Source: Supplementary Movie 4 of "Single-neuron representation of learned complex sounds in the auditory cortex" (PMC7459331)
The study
The authors train head-fixed, awake, water-deprived C57BL/6J mice to associate a brief sound with a water drop at a spout, and use two-photon calcium imaging and single-cell recording to study layer 2/3 neurons of the primary auditory cortex.

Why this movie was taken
It is an example of the repeated imaging of the cortex across training stages. Neurons express the calcium sensor GCaMP6f from an AAV (green, brighter when calcium rises). Top left: infrared camera view of the mouse and spout. Top right: live two-photon image; scale bar 10 µm. Below: the calcium trace ("Cell") from the region in the yellow square, and the licking trace ("Licking"). Vertical red lines mark the sound, a 50 ms broadband noise; water is pumped shortly afterwards. Four consecutive trials are shown for each condition, before and after training. Trace scale bars: 200% Δf/f and 1 s. No running clock is visible in the frames checked.

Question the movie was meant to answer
How do the calcium signal in the boxed region and the licking behave around the sound, and do they differ between the two conditions?

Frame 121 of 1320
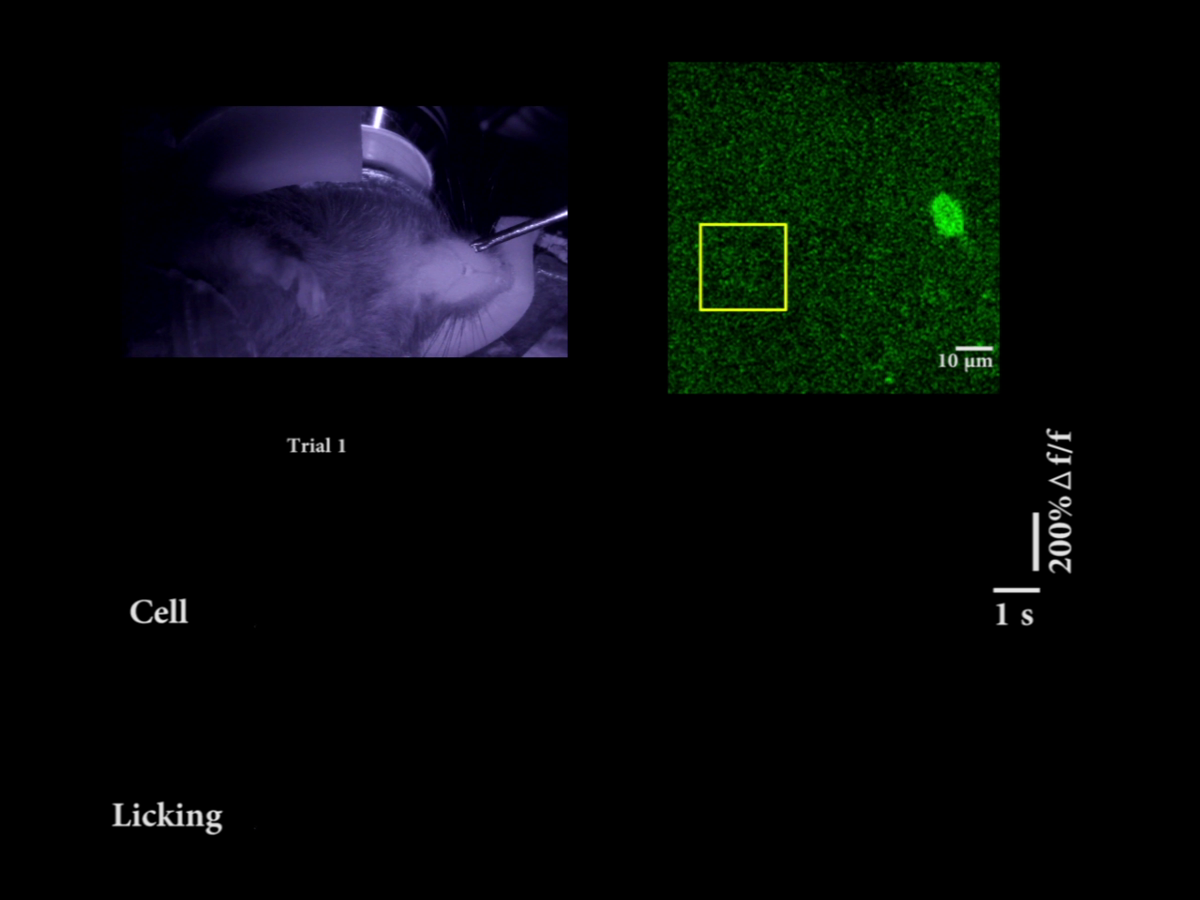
This is a cortical circuit coupled to a behaving, thirsty mouse. Layer 2/3 neurons of primary auditory cortex receive sound-driven input that reaches the cortex through the auditory thalamus, largely via layer 4, along with long-range inputs that can carry context and reward information. When a neuron fires, voltage-gated channels admit calcium, which binds GCaMP6f and brightens it within roughly a tenth of a second; the signal fades over several hundred milliseconds, so it reports spiking indirectly. In other recordings, layer 2/3 neurons fire sparsely, and many respond weakly to any given sound. The experiment asks whether pairing a brief noise with water changes how the boxed neuron responds, and whether licking changes with it.

Trial 1 is just starting in a mouse the movie's own title card places at the naive stage, with no sound marked and neither trace yet drawn. The box, about 23 µm wide or roughly two cell bodies across, is barely brighter than the surrounding neuropil, so any neuron there is probably near resting calcium. A neighbouring soma about 10 µm across shines brightly; it may be active, but strong sensor expression or a high calcium baseline would look the same in a single frame. The mouse sits with the spout at its snout and no tongue visibly extended, consistent with waiting.

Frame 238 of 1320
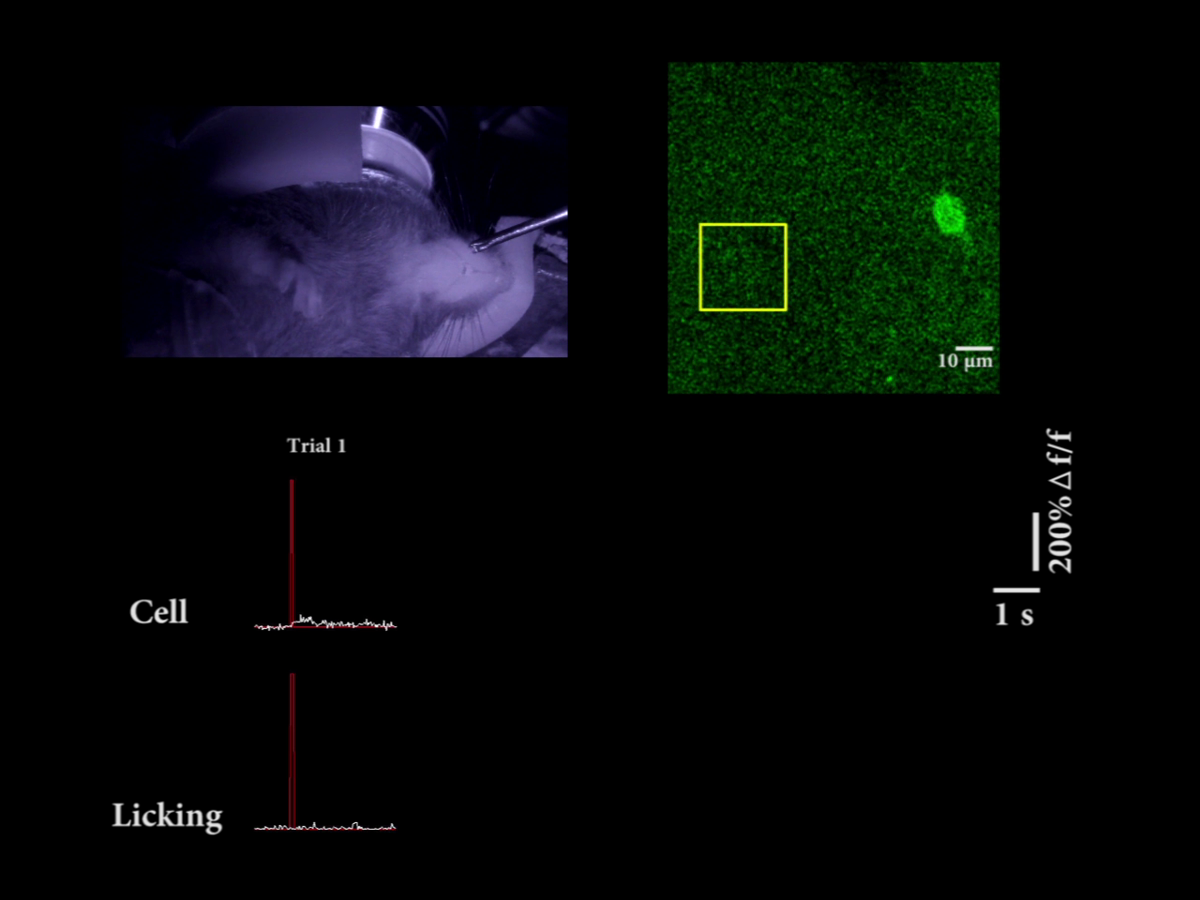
The boxed neuron gives a small calcium response to the noise, while the mouse makes no clear licking response. Averaged over the 0.8 s before the sound, the box holds a faint ring about 10 µm across with a darker centre, a soma at rest whose nucleus probably excludes GCaMP6f. After the sound this soma brightens by about 30–40%, against roughly 10% in the neuropil around it, so most of the signal comes from the cell. The drawn trace steps up at the sound, reaches roughly 20–40% Δf/f, and mostly subsides within about a second, leaving a slight elevation. The timing fits a few sound-evoked spikes followed by calcium extrusion and unbinding from GCaMP6f, though one trial cannot exclude a chance event.

Licking shows only tiny deflections, and no tongue clearly reaches the spout, so the mouse behaves as if the noise does not yet predict water. It is not still, however: forelimb and whiskers start moving about 0.2 s before the sound and move again at it, so movement-related input could contribute.

The bright neighbouring soma stays constant through the sound, which favours high expression or baseline calcium. Another soma-like disc just below it brightens by about a third some 1.6 s after the sound, so other cells here are active at their own times.

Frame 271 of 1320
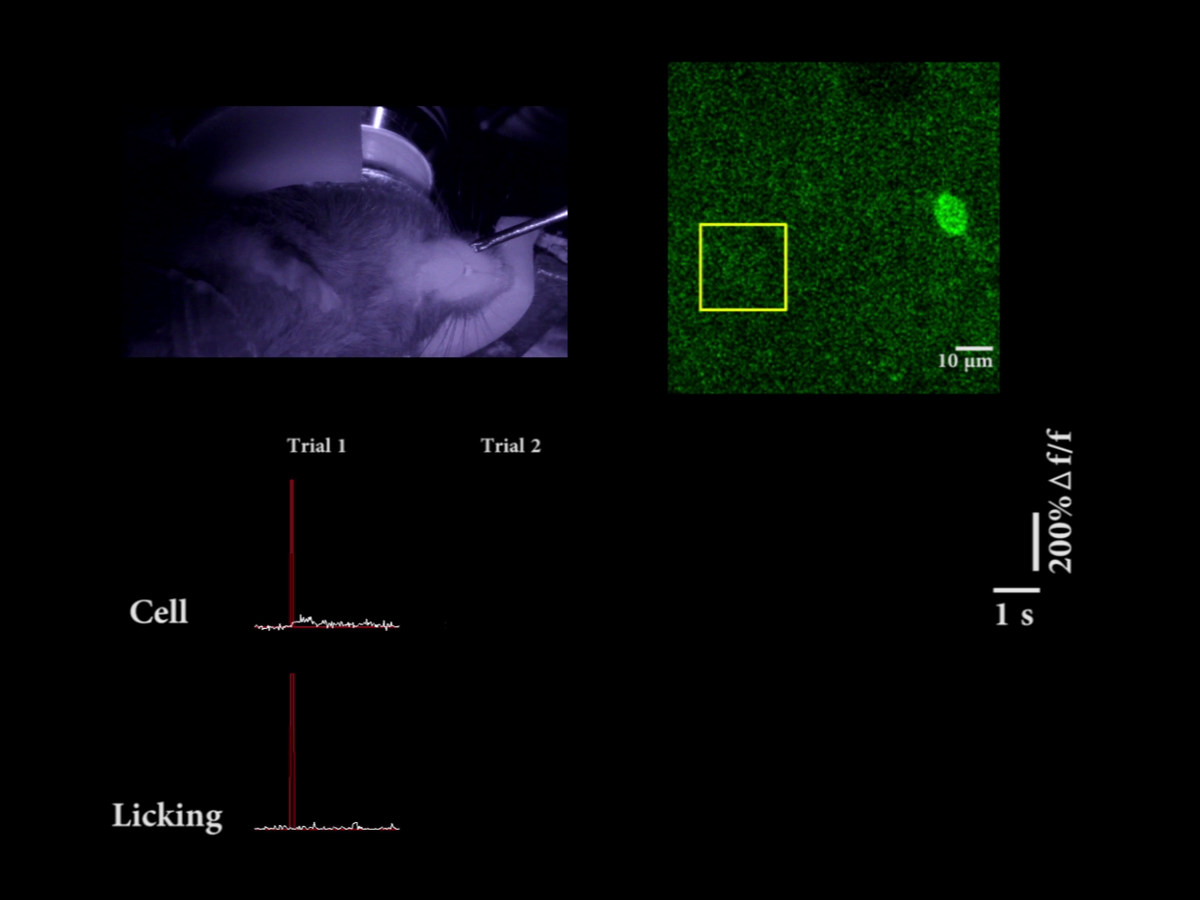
The circuit is back at its pre-sound baseline as trial 2 begins, with no noise marked and no new calcium or licking trace yet drawn. The boxed region is again barely distinguishable from the surrounding neuropil, which suggests that whatever raised calcium in trial 1 left no strong, lasting activity, though the gap between trials is not shown.

Trial 1 ended about 2.3 s after the noise without a licking burst. Since water is pumped shortly after the sound, the mouse apparently neither anticipated the drop nor promptly collected it, so the small calcium rise more likely reflects auditory or movement-related input than licking or drinking.

Although the box is wider than a soma, the "Cell" trace probably follows the soma rather than the whole box: in trial 1 the soma rose by about 40% at its peak and the full box by less than 20%, and the drawn peak matches the soma. The neighbouring soma remains bright across trials, further favouring strong expression or persistently high calcium.

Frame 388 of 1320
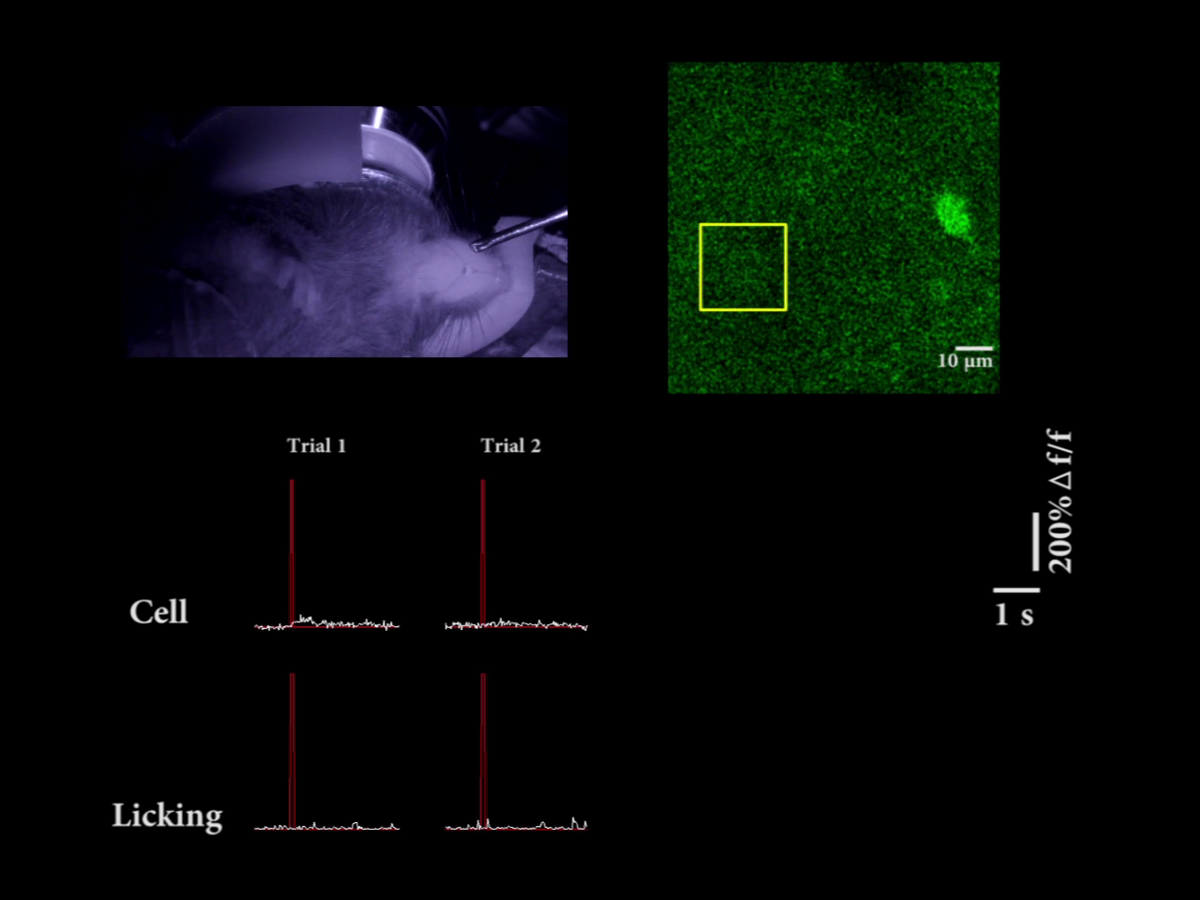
The boxed soma shows no clear sound-evoked calcium response in trial 2. Its trace wavers near baseline before and after the noise; the rise around 0.3–0.6 s averages only about 10% Δf/f, barely above the other fluctuations, and in the live image the soma's ring does not brighten at the sound. The step in trial 1 was therefore not reliably repeated. A neuron receiving weak or variable auditory drive could spike on one trial and stay below threshold on the next, but trial 1 could also have been spontaneous or movement-related.

Elsewhere in the field a diffuse spot, some 40 µm from the bright neighbour and outside the box, brightens by about 30–40% for most of a second, so another cell or process is active while the boxed soma stays quiet.

The mouse still shows no licking burst. Small deflections occur just before and after the noise and again from about 1.3 to 2 s later, alongside forelimb and whisker movements, so they are probably minor body or mouth movements rather than a cued response. The bright neighbouring soma holds steady, drifting less than 1 µm, so the flat trace is not explained by sideways tissue movement.

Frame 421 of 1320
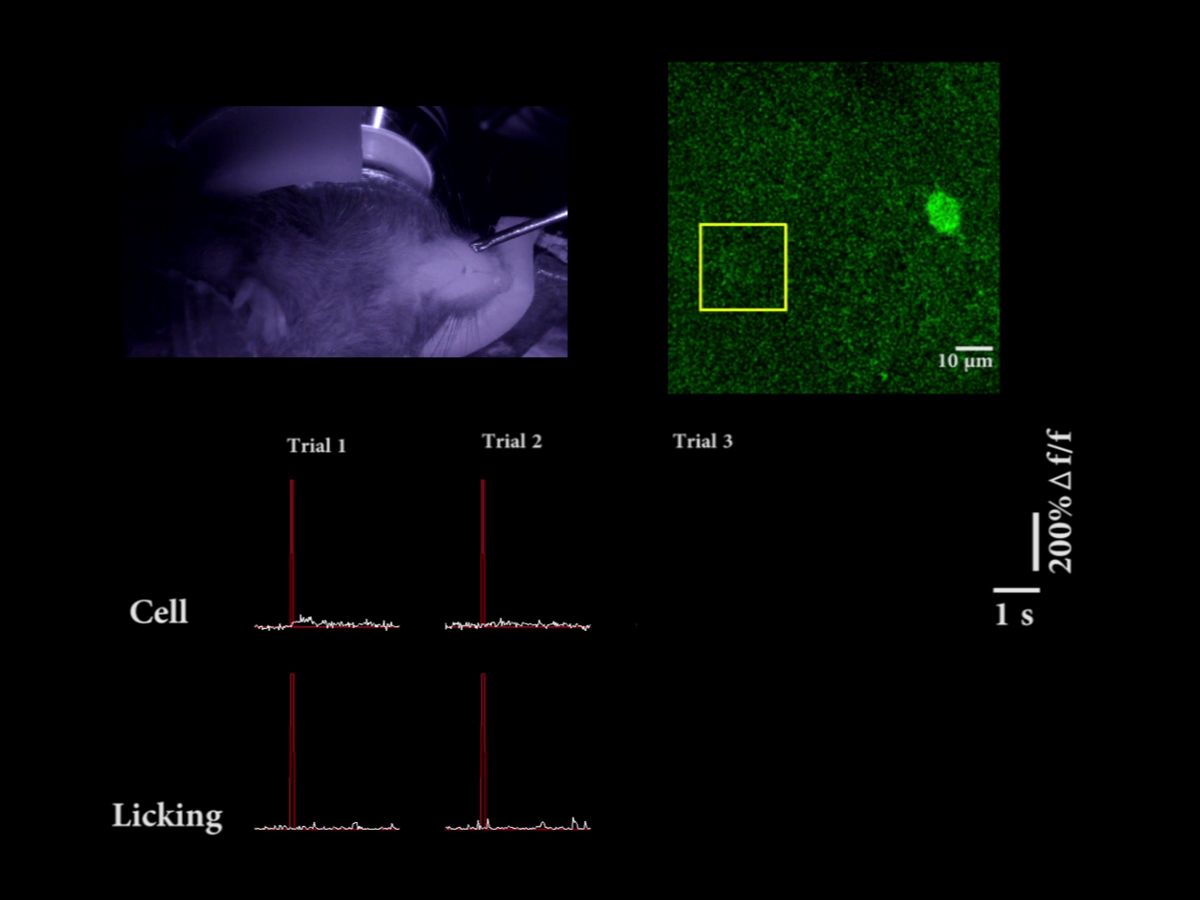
The circuit enters trial 3 without a visible calcium response carried over from trial 2. The boxed region remains only marginally brighter than the surrounding neuropil, and no noise has been marked. Trial 2 finished with the "Cell" trace near baseline and no licking burst, so across two trials the noise has not driven water-seeking, and the calcium step of trial 1 remains an isolated event.

The mouse is not motionless: its forelimb appears to have shifted position since trial 2, although no tongue reaches the spout. The neighbouring soma lies about 3 µm from its earlier place and looks rounder, with its lower process less distinct. Awake mice's brains commonly move by micrometres during body movement, so tissue displacement probably explains this better than any change in the cell. The same displacement could move the boxed neuron relative to the focal plane and add small, non-calcium fluctuations to its trace.

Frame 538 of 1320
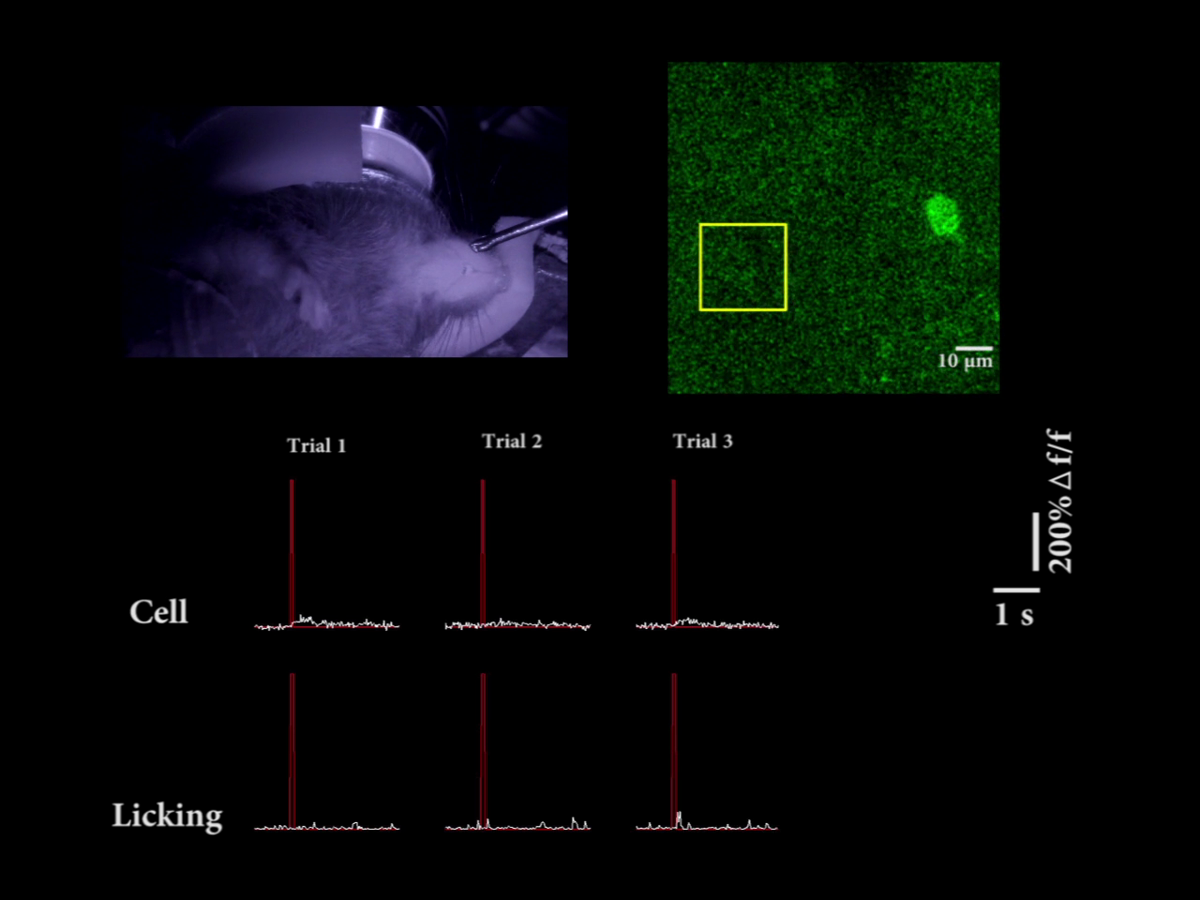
The noise is again followed by a small calcium rise in the boxed region. Its trace climbs to roughly 20–25% Δf/f within about 0.3 s and is nearly back at baseline by 0.8 s. Such a rise has now followed the sound clearly in two of three trials, so weak, unreliable auditory drive looks more plausible than it did after trial 2. The live image supports it only loosely: the soma brightens by just over 10%, and does so about 0.9 s later than the drawn trace.

This time the mouse also moves: its licking trace shows a brief double deflection about 0.1 s after the noise, and the forelimb shifts at the same moment. In other work sounds evoke small body movements, some startle-like within 50 ms (PMC9905016), so this is probably such a twitch; no sustained licking follows and no tongue visibly reaches the spout. The imaged tissue then jumps by nearly 3 µm, peaking about 0.8 s after the marked sound in the live image. If the twitch caused that jump, this trial's two-photon clip runs most of a second behind the camera and traces, which would also explain the late brightening. Movement-related input or tissue displacement could therefore contribute to this trial's small signal. The neighbouring soma keeps its brightness throughout, showing no matching transient.

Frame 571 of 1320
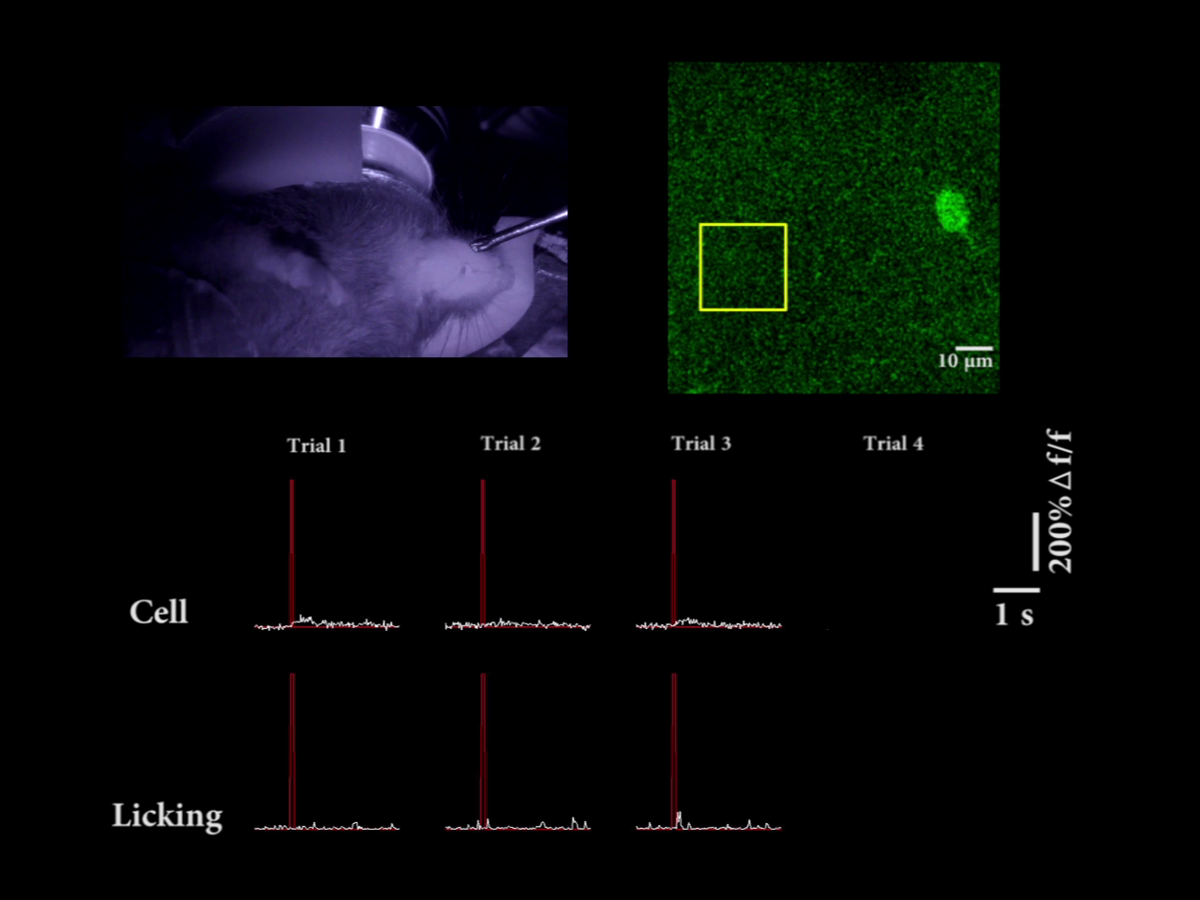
The circuit starts trial 4 at rest: the boxed region again barely differs from the surrounding neuropil, and no noise has been marked. Trial 3's calcium trace finished near baseline, so the small rise after the noise was transient and left no lasting activity.

Trial 3's licking trace also ended without a sustained bout, showing only small, isolated deflections after the early twitch. Across three trials, then, the noise has sometimes been followed by a weak calcium signal but never by a licking bout. This fits an auditory input that the mouse has not yet linked to water, though low motivation could also keep it from licking.

The mouse has changed forelimb posture since trial 3, and the neighbouring soma sits roughly 2–3 µm from its previous position, with its lower process visible again. Brain movement probably carried a slightly different slice of the cell into focus, so shifts this small remain a possible source of minor trace fluctuations.

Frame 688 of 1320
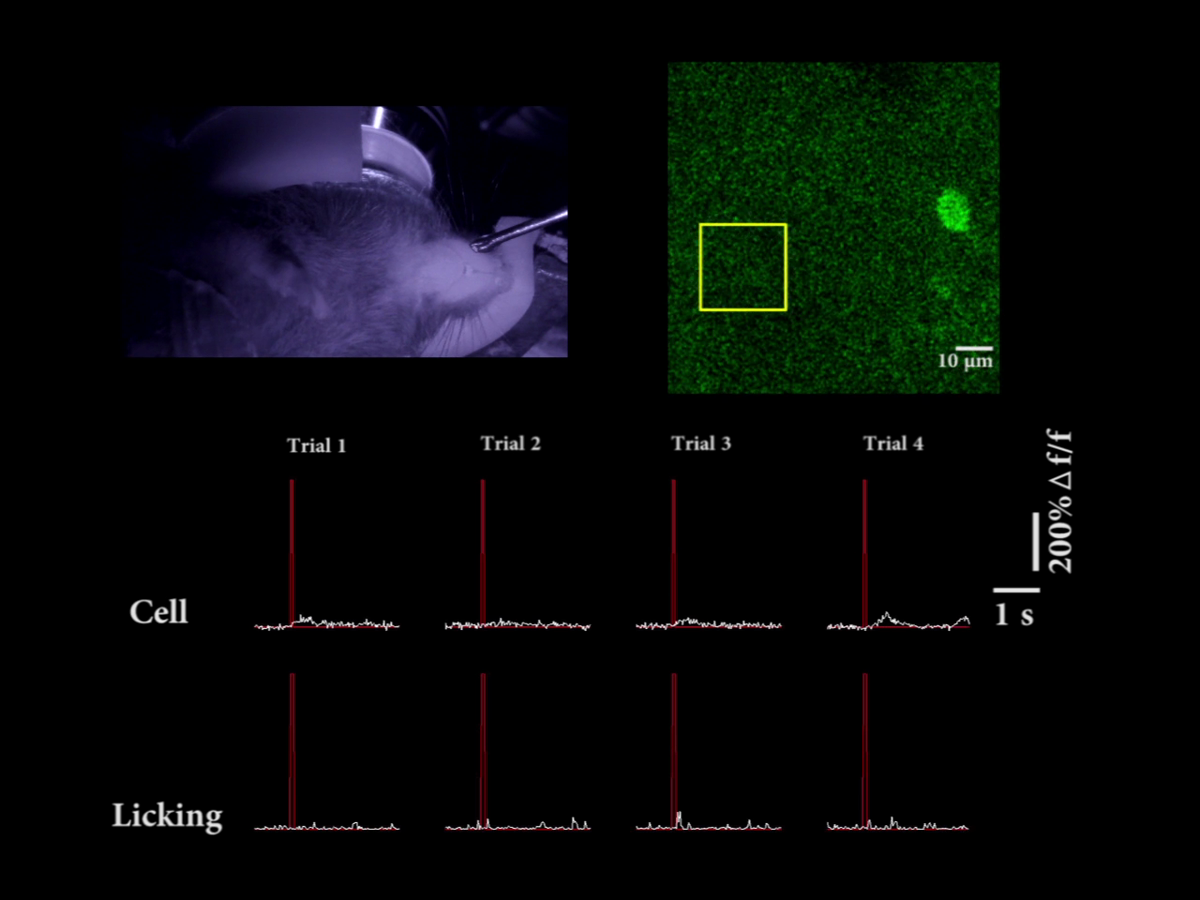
The boxed neuron gives its largest calcium rise so far after the noise, climbing to about 45–50% Δf/f at roughly 0.5 s and falling back near baseline by about 1 s. The source is now visible as a cell: the ring-shaped soma in the box brightens by about 55–65% while the neuropil around it changes by only a few per cent. In the live image this happens about 1.4–1.5 s after the marked sound, a second later than in the trace. One event shown out of step, with the two-photon clip lagging, is the likeliest reading, as in trial 3, but it leaves the true delay from the sound less certain.

A rise has now followed the sound in three of four trials, which strengthens the case for weak, variable auditory drive. The slow climb suggests several spikes spread over a few hundred milliseconds rather than one at sound onset. Licking still shows only small, scattered deflections, with no bout and no tongue clearly at the spout, so the mouse shows no sign of having linked noise to water.

A second rise, about 30% Δf/f, appears some 2.1 s after the sound, shortly after a forelimb movement at about 1.75 s. Movement-related activity or spontaneous spiking is likelier than a delayed sound response. The bright neighbour shifts by only about 0.5 µm, so nothing shows a sideways displacement large enough to explain it. The spot appearing below that neighbour late in the trial is another soma-like disc, which brightens by about half; it also brightened late in trial 1.

